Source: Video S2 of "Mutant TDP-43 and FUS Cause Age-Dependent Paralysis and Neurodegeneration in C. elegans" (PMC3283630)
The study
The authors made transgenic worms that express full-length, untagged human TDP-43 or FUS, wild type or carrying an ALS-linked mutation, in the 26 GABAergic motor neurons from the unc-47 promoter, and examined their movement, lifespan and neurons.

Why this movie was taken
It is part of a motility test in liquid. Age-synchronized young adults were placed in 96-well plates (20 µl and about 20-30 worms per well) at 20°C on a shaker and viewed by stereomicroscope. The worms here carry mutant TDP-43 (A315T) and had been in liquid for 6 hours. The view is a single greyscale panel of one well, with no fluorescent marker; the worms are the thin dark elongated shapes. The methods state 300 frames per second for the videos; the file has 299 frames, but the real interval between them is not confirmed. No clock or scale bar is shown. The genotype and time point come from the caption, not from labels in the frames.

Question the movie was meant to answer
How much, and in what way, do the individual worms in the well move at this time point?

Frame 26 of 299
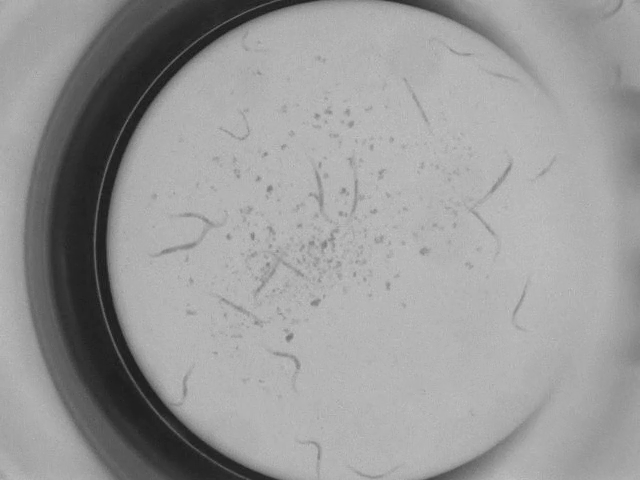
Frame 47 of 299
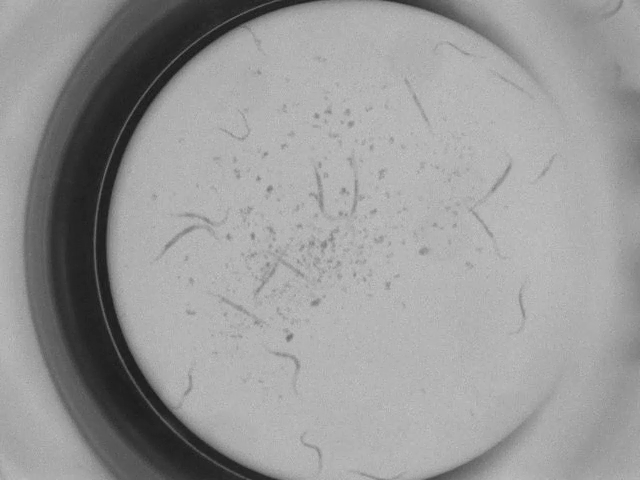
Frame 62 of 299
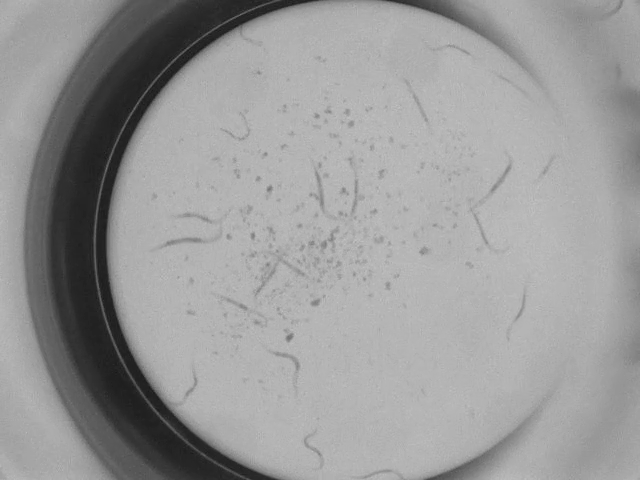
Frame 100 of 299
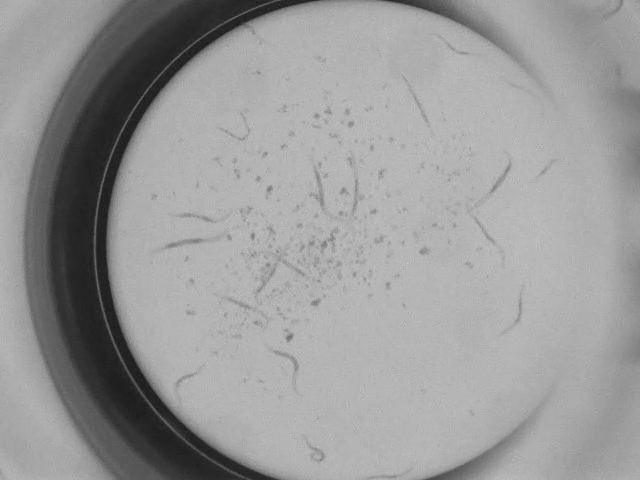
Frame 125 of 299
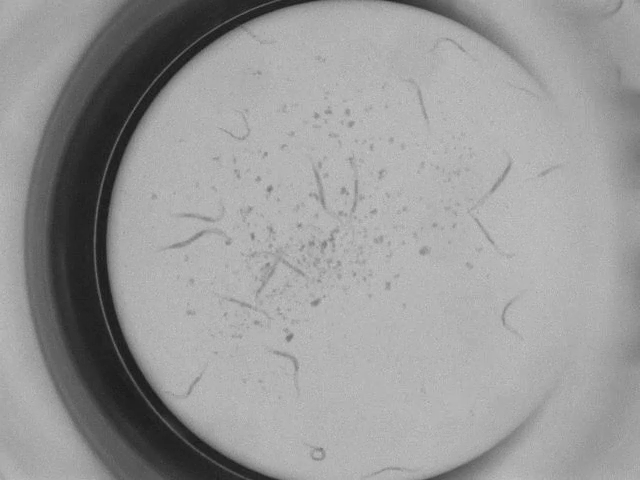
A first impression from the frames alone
Slow bending here is long dwell plus a quick flip, not a uniformly slowed stroke. Frames: the worm holds nearly the same arc at frames 35-52. By frame 60 its inner end has switched to the opposite side, where it stays through about 77. By 86-94 it is back in the first posture. Each switch fits within about 8-9 frames, while each hold lasts about twice that, so the time course is nearly a square wave. Inference: muscle power and side-switching look intact, and the fault is in leaving each bent state. A motor circuit working as a relaxation oscillator with delayed release could do this, through weak cross-inhibition, altered proprioceptive threshold or low arousal. Bend frequency alone would hide the difference between long dwell and slow movement.

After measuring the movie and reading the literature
Slow mutant worms bend slowly, not in flips
In the two slow TDP-43 mutant worms that could be tracked, only 1 of 8 bent postures was clearly held, and most strokes were smooth, so the suggested 'long hold then quick flip' pattern does not hold up as a rule.

Tests that the claim needs and that could not be run come first: no healthy worm swimming as slowly was available, and no GABA mutant, drug or optogenetic data exist here. Cause and mechanism are therefore untested, and no genotype claim is made.

The claim was that a slow TDP-43(A315T) swimmer holds each bent posture and then flips at normal speed. I fitted the centreline of the named worm in every frame, together with its touching neighbour. One hold is real: at frames 39-54 the bend is nearly constant, filling 0.73 of a half-cycle against 0.51 for a sine wave. The rest does not survive. The next switch is only crossing zero at frame 61 and peaks at 74; the second 'hold' is a rounded peak (0.57); the third posture is a ramp that turns at once (0.42). Transits take 11-13 frames, not 8-9.

An isolated, equally slow worm in the same well shows no clear hold at any of 5 extrema. Together the two worms give 1 clear hold in 8 extrema, and 1 of 10 half-cycles with a transit fraction below 0.5 (sine 0.59, squarish wave 0.21). One worm each from N2, wild-type TDP-43 and mutant FUS at 6 h, and mutant TDP-43 at time 0, gives 0.59-0.65. Over 31 half-cycles, transit scales with cycle length (log slope 0.95, r=0.98).

Against this reading: that slope is mostly between worms. Inside the named worm, transit hardly changes while the half-cycle nearly doubles (slope 0.21, n=4, p=0.39 against no scaling, about 0.05 against full scaling), and its first two switches peak at 1.87 and 1.47 times sine speed. One other measuring position gives scaling, another does not. Dwell may thus contribute to that worm's irregularity. Contact with the neighbour or ordinary irregularity could cause the single hold; neither was tested. Frame rates are unknown, which affects speeds but not shape fractions. Head and dorsal-ventral side were not identified.

The paper reports only the fraction paralysed. Slower swimming with impaired GABA signalling is published (PMC7986531), and a threshold-switching relaxation oscillator is already a published model of healthy undulation (PMC8560089). What remains is one prolonged hold in one worm.

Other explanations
1. Contact or drag from the upper worm or debris caused the one hold: the moving end crosses the neighbour at frames 17-34 and lies beside it through the hold; the isolated worm has 0 of 5 holds. Against: other contacts in the same worm give no hold. About 0.3 for that hold; untested.
2. Ordinary cycle-to-cycle irregularity of a slow swimmer: half-cycles 29, 24, 20, 16 in one worm. About 0.5 for that hold; untested.
3. Relaxation oscillator with delayed release from each bent state (first reader): predicts low transit fraction and high dwell in every cycle. Found in 1 of 10 half-cycles and 1 of 8 extrema. The nearly constant transit in the named worm (n=4) is for it. About 0.06.
4. Normal nonsinusoidal waveform: healthy worms switch muscle moment fast (about 100 ms) between plateaus (about 0.5 s) and bend slower than they straighten (PMC8560089). Could explain mild asymmetry; not mutant-specific.
5. Codec or repeated-frame artefact: not supported.

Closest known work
PMC7986531 (opened), nearest: loss or acute inhibition of GABA transmission lowers swimming and crawling frequency and speed (0.5 to 1 Hz when inhibition was lifted). Same: slow swimming with impaired GABA neurons. Differs: no TDP-43; no dwell versus switch split in the passages read.
PMC8560089 (opened): healthy forward undulation is nonsinusoidal and fits a proprioceptive-threshold relaxation oscillator; the sawtooth phase response remains in unc-49 mutants. Same: the proposed mechanism. Differs: healthy worms.
PMC3407135 (opened): same strains and liquid paralysis assay; no waveform in the passages read.
PMC2834598 (abstract only): swimming alternates with quiescence; whole bouts, not single strokes.
Left as new: nothing beyond one hold in one worm.

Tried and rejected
A first two-worm fit locked the moving end onto debris and was discarded; a multi-start version timed out. The masked fit worked to frame 127; overlapping later frames were not measured. Control tracks were cut where the fit was lost: N2 after 33, mTDP-43 time 0 after 32, wtTDP-43 after 52, and the mFUS pooled set at 120. Variance explained is low in the N2 crop (about 0.2) and wtTDP-43 crop (about 0.4) because of other dark structures; overlays of the body were acceptable in the frames used, but some wtTDP-43 tips were wrong. The -0.5 to 0.2 joint was rejected for the named worm because that region barely bends; it gave only two half-cycles, fractions 0.66 and 0.85 with peak speed 2.0 and 2.9 times sine.

NOT RUN: GFP control tracking, more worms per movie, unc-25 or unc-47 mutants, wild type slowed to the same frequency, muscimol, optogenetics. The last four need new experiments, and without a frequency-matched control no genotype claim can be made.

